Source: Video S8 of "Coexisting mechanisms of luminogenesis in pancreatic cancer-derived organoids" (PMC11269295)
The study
The authors grow branched organoids from mouse pancreatic ductal adenocarcinoma (PDAC) cells (line 9591, from a Ptf1a-Cre; Kras-G12D mouse) in collagen I gel, and image them live to study how solid branches become hollow.

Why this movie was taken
To follow a cell-cell adhesion protein in living branches. The cells carry E-cadherin labelled at its endogenous locus with mNeonGreen, shown here in greyscale (brighter means more signal). No drug treatment is mentioned. Single panel showing part of a branched organoid, at about days 7-10 of culture. Each frame is a confocal summed-slice projection, so signal from different depths is added together. One image every 30 min; printed clock (hh:mm:ss) from 00:00:00 to 44:00:00. Scale bar 100 µm. Black areas that appear at the image edges are probably from drift correction, not biology.

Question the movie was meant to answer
How, if at all, do the amount and distribution of E-cadherin in the branches change over time?

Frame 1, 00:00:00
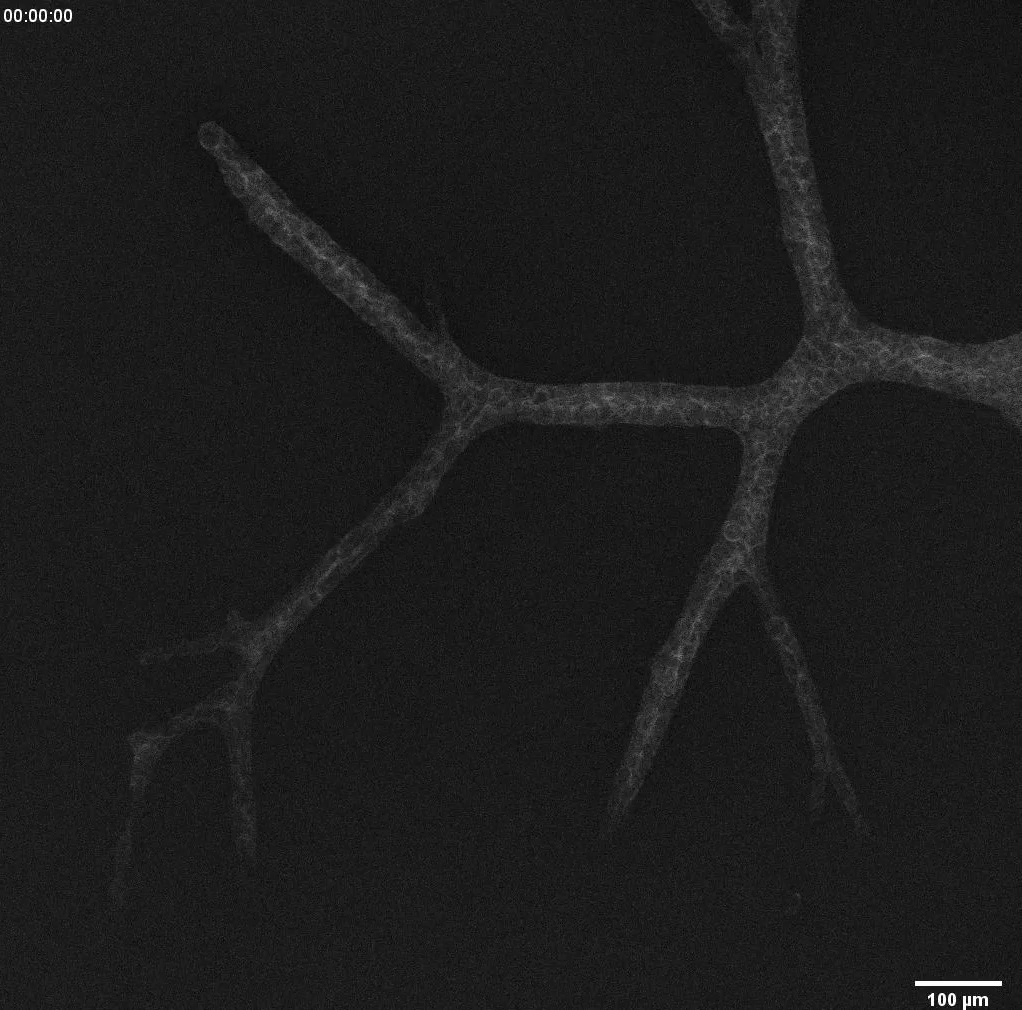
These pancreatic cancer cells have built a continuous branched epithelium inside collagen I, held together by E-cadherin. E-cadherin molecules on neighbouring cells bind each other across the gap and, through catenins, connect to actin, so adhesion and contractile tension pass from cell to cell. The endogenous mNeonGreen tag reports both how much E-cadherin the cells carry and where they place it. In other epithelia, cells around a forming lumen polarise and concentrate junctions near their apical side. The movie can therefore test whether E-cadherin rises or is redistributed as solid branches mature toward hollow ones.

At the start, E-cadherin is modest and outlines cells as a fine mesh throughout the trunks and junctions, so the cells already adhere on many sides. The main branches are roughly 40-50 µm wide, several cells across, and no continuous cavity is evident, consistent with a solid cord. Short, patchy streaks of stronger signal run along the middle of several branches; these could be early enrichment of inner contacts, or simply more membranes added together where the branch is thickest. The same summing may explain why the slender, tapering tips look dim. A few cells have conspicuously round outlines, possibly because they are dividing, but one frame cannot settle that.

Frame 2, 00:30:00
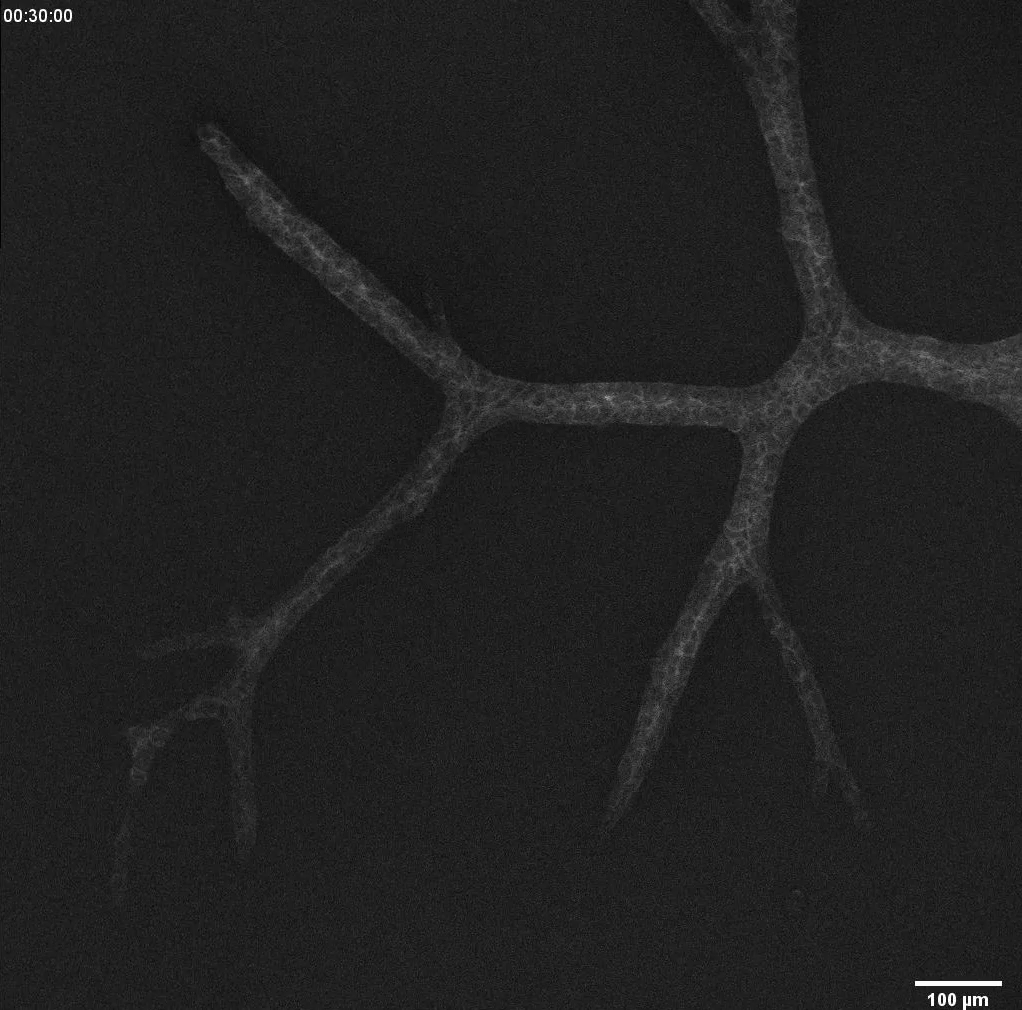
Over this half hour the epithelium keeps its architecture while individual cells shift within it. The branches hold their width, course and junctions, but the fine E-cadherin mesh does not match cell for cell between the two frames. This suggests that the cells are moving or changing shape while staying attached, which requires contacts to be remodelled rather than fixed. At 30 min sampling, I cannot track individual neighbour exchanges.

The conspicuously round cell at the end of the upper-left branch has lost its clear ring-like outline. That would fit a cell finishing division and flattening back, but no daughter pair is resolved, so it may simply have moved or changed shape.

The E-cadherin streaks along the branch middles persist as a patchy pattern with altered detail, and no cavity has opened. The amount of E-cadherin shows no convincing rise, because the cell-free background is also slightly brighter.

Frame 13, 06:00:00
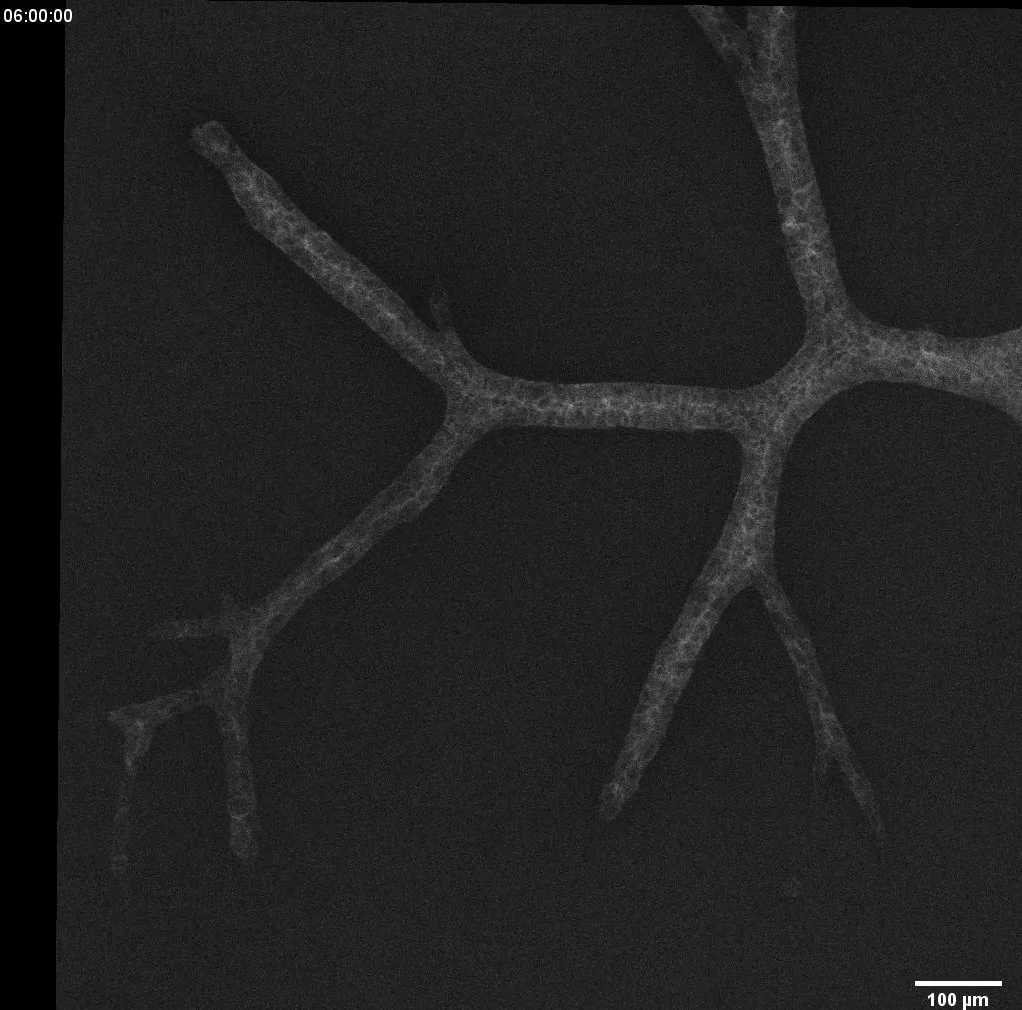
Several branch ends are giving up their slender, pointed form and becoming blunt, while the trunks keep their layout and begin to gain E-cadherin signal. The upper-left tip broadens progressively into a small rounded cap beyond a narrower neck, and by 06:00 the lower-central branch and parts of the lower-left cluster also end in rounded cells or bulbs. The farthest lower-left tip has pulled back slightly. These cells are probably shifting from protruding into collagen toward a more compact, cohesive arrangement, with cell contraction or cells moving in from behind as possible causes. The response is not uniform: the slim lower-right tip stays tapered and has advanced slightly.

E-cadherin above background rises by roughly 15-30% in the trunks, while they widen by only about 5-10%. Thicker branches alone would therefore explain only part of the gain, so the cells are probably accumulating E-cadherin at their contacts. The blunted ends still show cell outlines, so they reshape while remaining attached. The mesh keeps changing, the mid-branch streaks gain no extra prominence, and no continuous cavity has opened.

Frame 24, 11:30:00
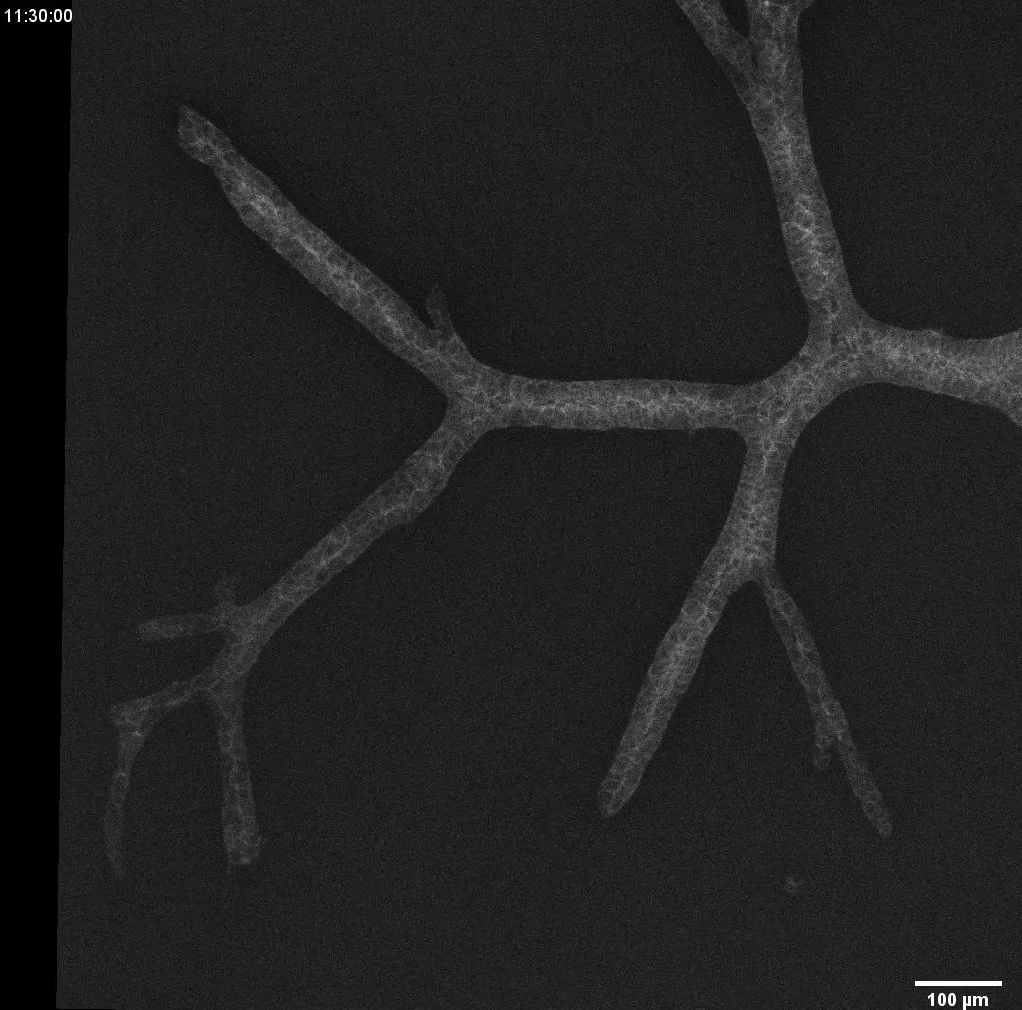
The epithelium is gaining E-cadherin signal clearly while its branches keep filling out. Signal above a nearly steady background rises by about 30% in the main trunks and nearly 40% in the thinner lower-left trunk, but widths grow by only about 6-10%. Added cell layers in a summed image can therefore account for only a minority of the gain, and the cells are probably making or stabilising more E-cadherin. In the upper trunk, strong inner contacts appear by about 08:00 and persist in changing form, suggesting local reinforcement rather than a continuous apical line. No cavity is evident.

The tips are still active. The upper-left cap pushes about 30 µm farther into the collagen, mostly late in the interval, becoming angular as its neck fills with cells. The far lower-left end also becomes slender again. The earlier shift toward compact tips was therefore not one-way: these ends probably alternate between rounding and protruding. By contrast, the lower-right branch thickens and blunts with little net advance, its cells now clearly outlined.

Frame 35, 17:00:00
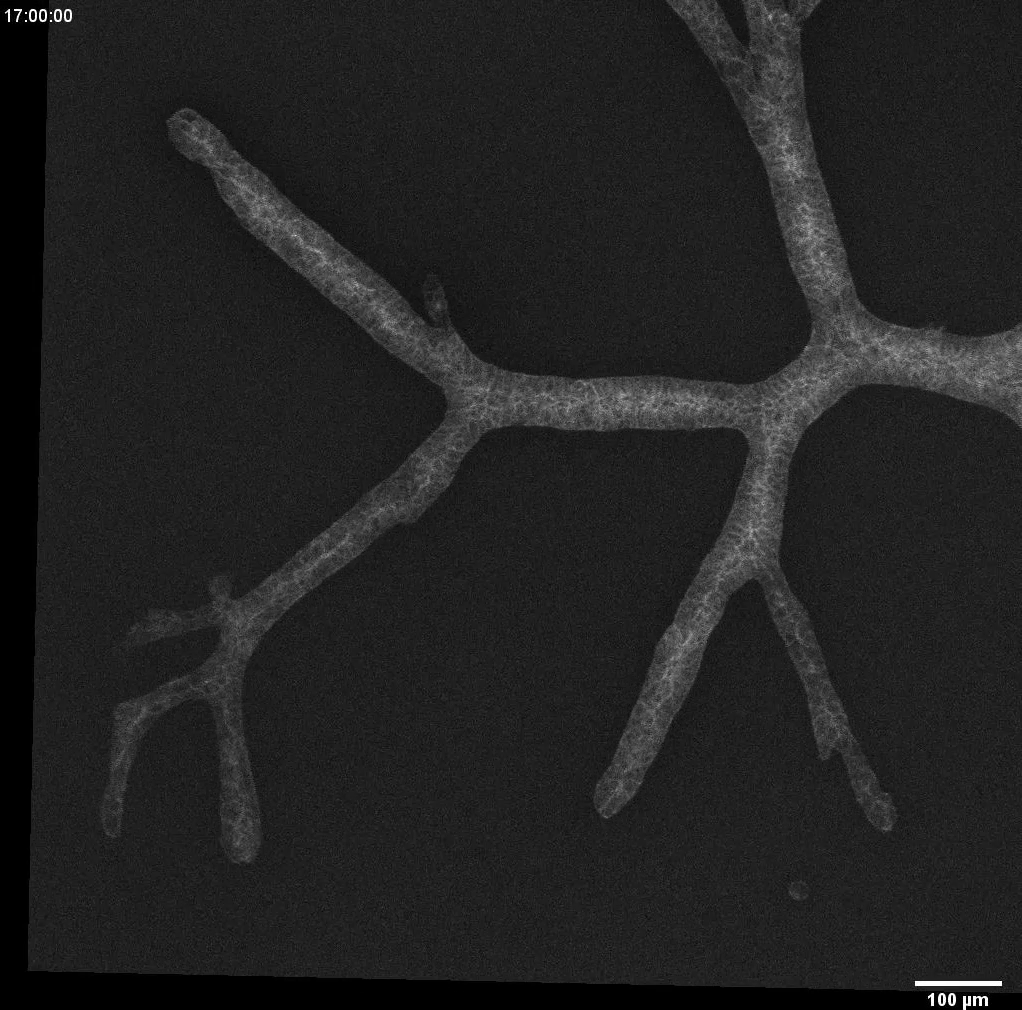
The organoid is again shifting from protrusion toward compact, rounded ends, while its trunks thicken and keep accumulating E-cadherin. The far lower-left tip withdraws steadily by about 40 µm and rounds off. Its neighbour swells into a bulb, the angular upper-left cap becomes smooth, and the lower-right tip becomes bulbous. Cells are probably contracting or packing together more strongly than they push into collagen, though proliferation could also fill the bulbs. The small lower-left side branch is the exception, ending with a ragged, extended tip.

The horizontal trunk widens from roughly 57 to 62 µm, about 8%, yet its E-cadherin signal rises by about a quarter over a steady background; the lower-left trunk gains nearly 40%. Added cell layers could explain only a small part of this. In the upper trunk, outlines near the margins begin to run across the branch, an early hint that cells are orienting between the collagen and the axis. In the upper-left branch, strong axial streaks at 13:30-14:00 later break into a broader mesh with shorter streaks, so inner contacts are still being remodelled rather than settling into a stable apical line. No continuous cavity is evident.

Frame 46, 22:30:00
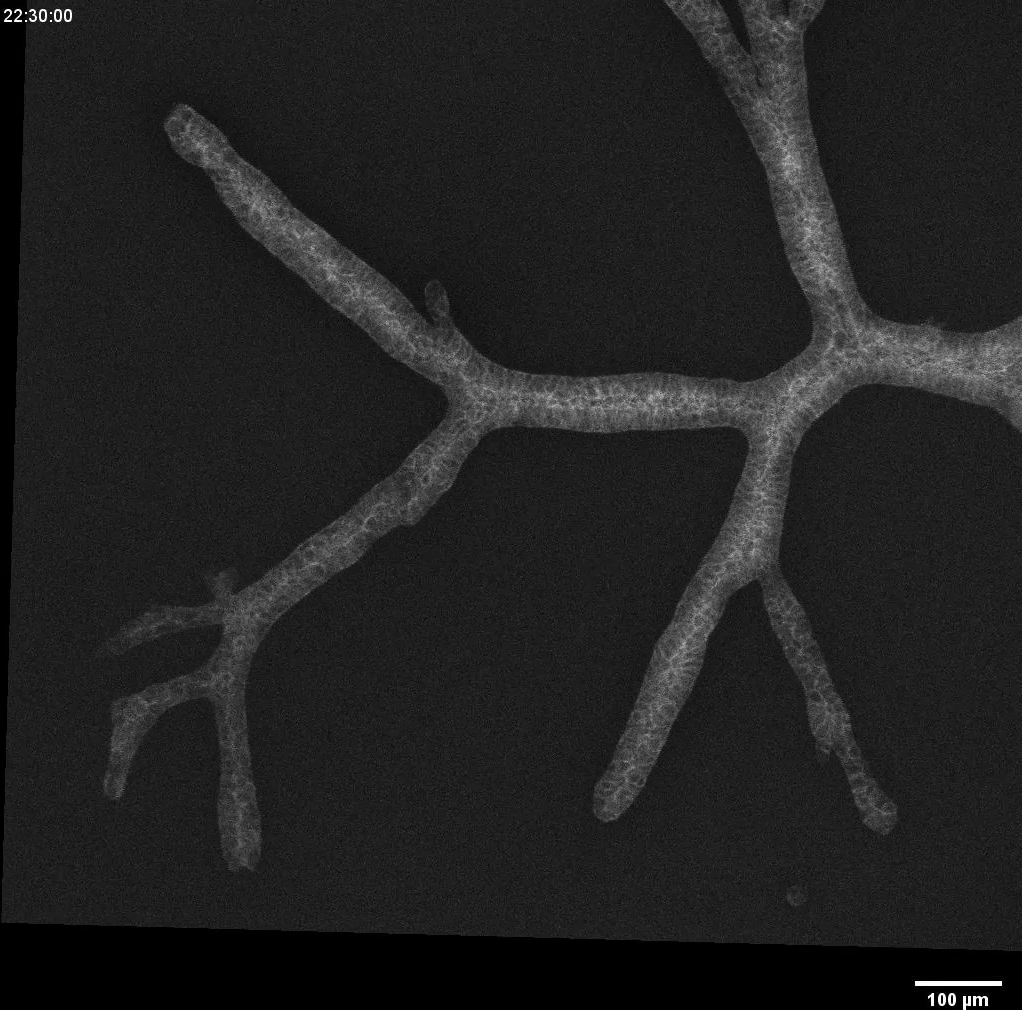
The trunk cells appear to be organising around the branch axis, a possible step toward polarity that precedes any visible lumen. In the horizontal trunk, as in the upper trunk, outlines near both margins increasingly run across the branch, flanking a brighter, finely meshed middle. E-cadherin is now added unevenly: the trunk's collagen-facing rim barely brightens, while its mid-wall and axis each gain more than 10%. Cells may be elongating from the collagen side toward the centre and keeping new E-cadherin on their inner and lateral contacts. Axial streaks in the lower-left trunk still shift and break up, so no continuous apical line has formed, and no cavity is evident.

The lower-left trunk thickens from roughly 49 to 54 µm, and the horizontal trunk widens slightly. Average E-cadherin signal rises by about 15-20% over a steady or slightly darker background, again more than the widening.

The far lower-left tip withdraws steadily by another 45 µm or so while the stretch behind it thickens, suggesting that cells pack back into the branch. The nearby side branch instead extends a thin tip by about 25-30 µm, so protrusion is locally controlled. Most other ends stay blunt and nearly stationary.

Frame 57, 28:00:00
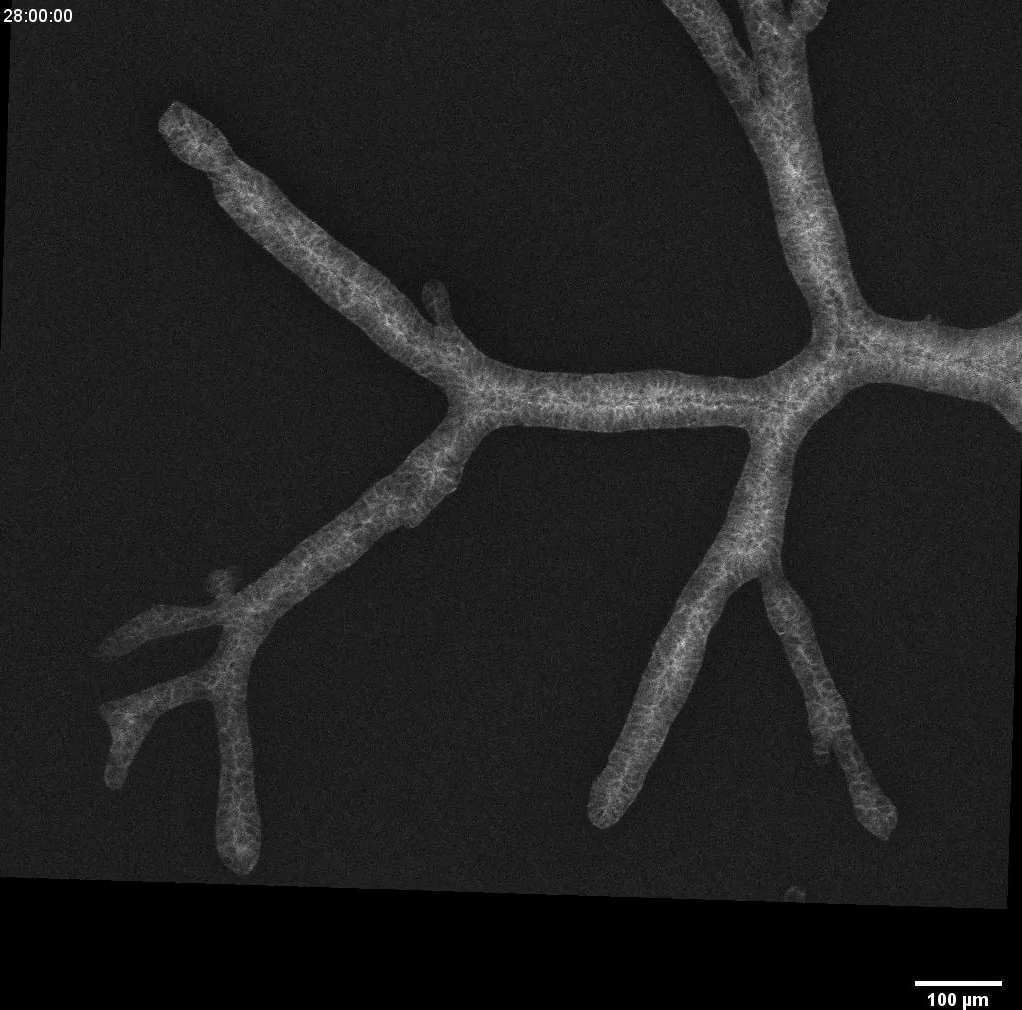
The trunk cells are strengthening their radial arrangement and adding E-cadherin mainly away from the collagen, which supports the idea that they are building an inner, apical-like side. In the horizontal trunk, the finely meshed middle has condensed locally into a narrow bright line along the half nearest the central junction, with cell outlines running from it toward the collagen side. Fine dark breaks along this line, and along the trunk beyond the central junction, could be the first slit-like openings, but depth summing prevents a firm call. The lower-left trunk lags: its margins are only now turning from lengthwise to crosswise outlines, and its axial streaks join outlines radiating from them, resembling rosettes, but stay discontinuous.

E-cadherin still rises by about 15-20% while these trunks barely widen, so the cells themselves probably carry more of it. In the horizontal trunk the mid-wall and axis brighten about equally and the rim hardly at all. The shift is therefore a broad one, away from the collagen-facing edge rather than into the axis alone.

The ends have quietened. The far lower-left tip's withdrawal has nearly stopped, although its bend pushes out an angular spur of roughly 15 µm. The upper-left cap fills out beyond its narrow neck, and the lower-left bulb smooths, keeping an axial streak.

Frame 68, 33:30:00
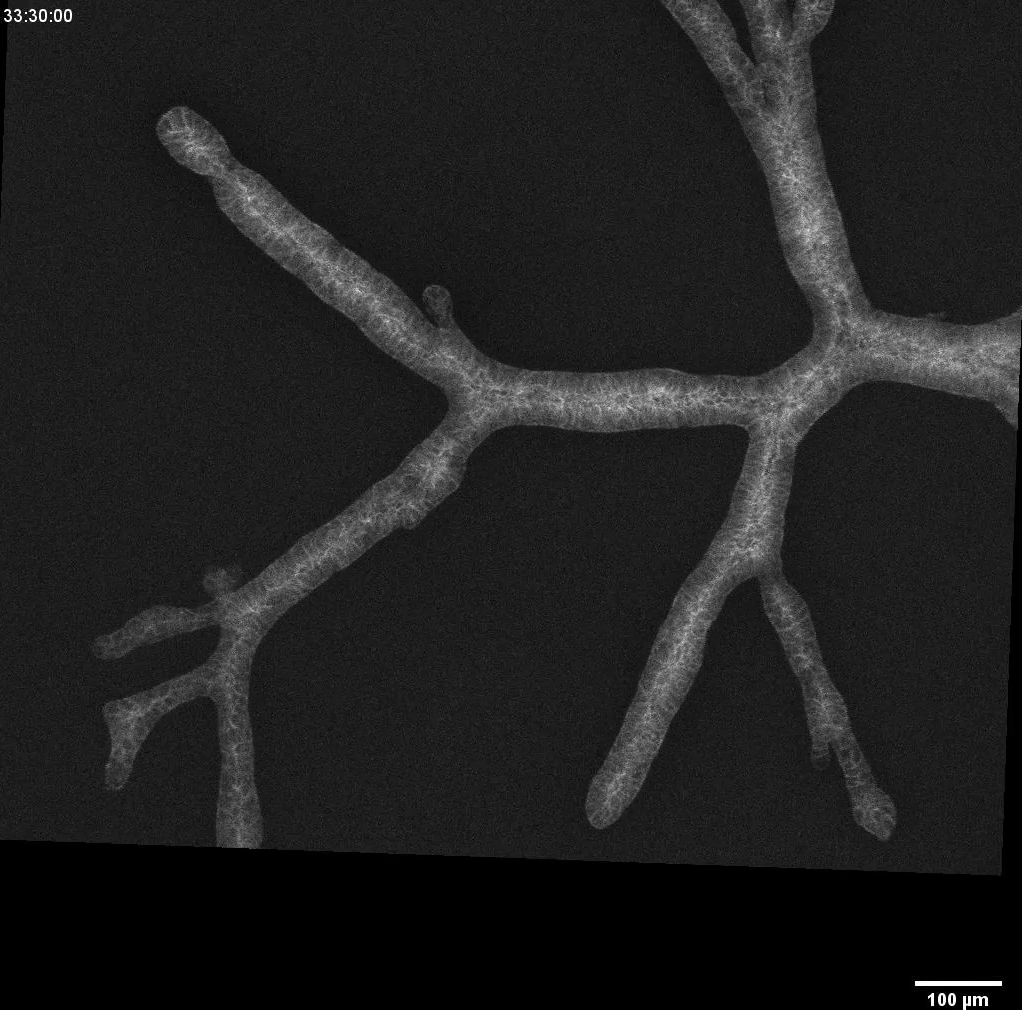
The axial organisation is spreading into thinner branches, but it remains plastic. In the lower-left trunk, the separate rosette-like streaks increasingly link into a jagged axial seam with cell outlines slanting from it toward the margins. In the downward branch beyond it, a finer axial line extends up from the bulb by about 31:30 and persists. These cells are probably aligning inner, apical-like contacts with their neighbours'.

In the horizontal trunk, the narrow line seen at 28:00 has instead broken into a patchy mesh with small dark gaps, although outlines still run across its margins. That line was therefore not yet a stable apical seam; the gaps could be tiny openings or cell interiors, and no continuous cavity is evident. E-cadherin there has nearly levelled off, but the thinner lower-left trunk still gains about 10% with little widening. Accumulation is therefore slowing first where the trunk is thick, while contacts go on being rearranged everywhere.

The ends barely advance. The lower-left side branch rounds its formerly extended tip, and the upper-left cap becomes smoother, with outlines radiating from a bright core. At the lower-left fork, a strongly outlined cell rounds into a complete ring by 31:00 and is gone by 31:30, possibly a division.

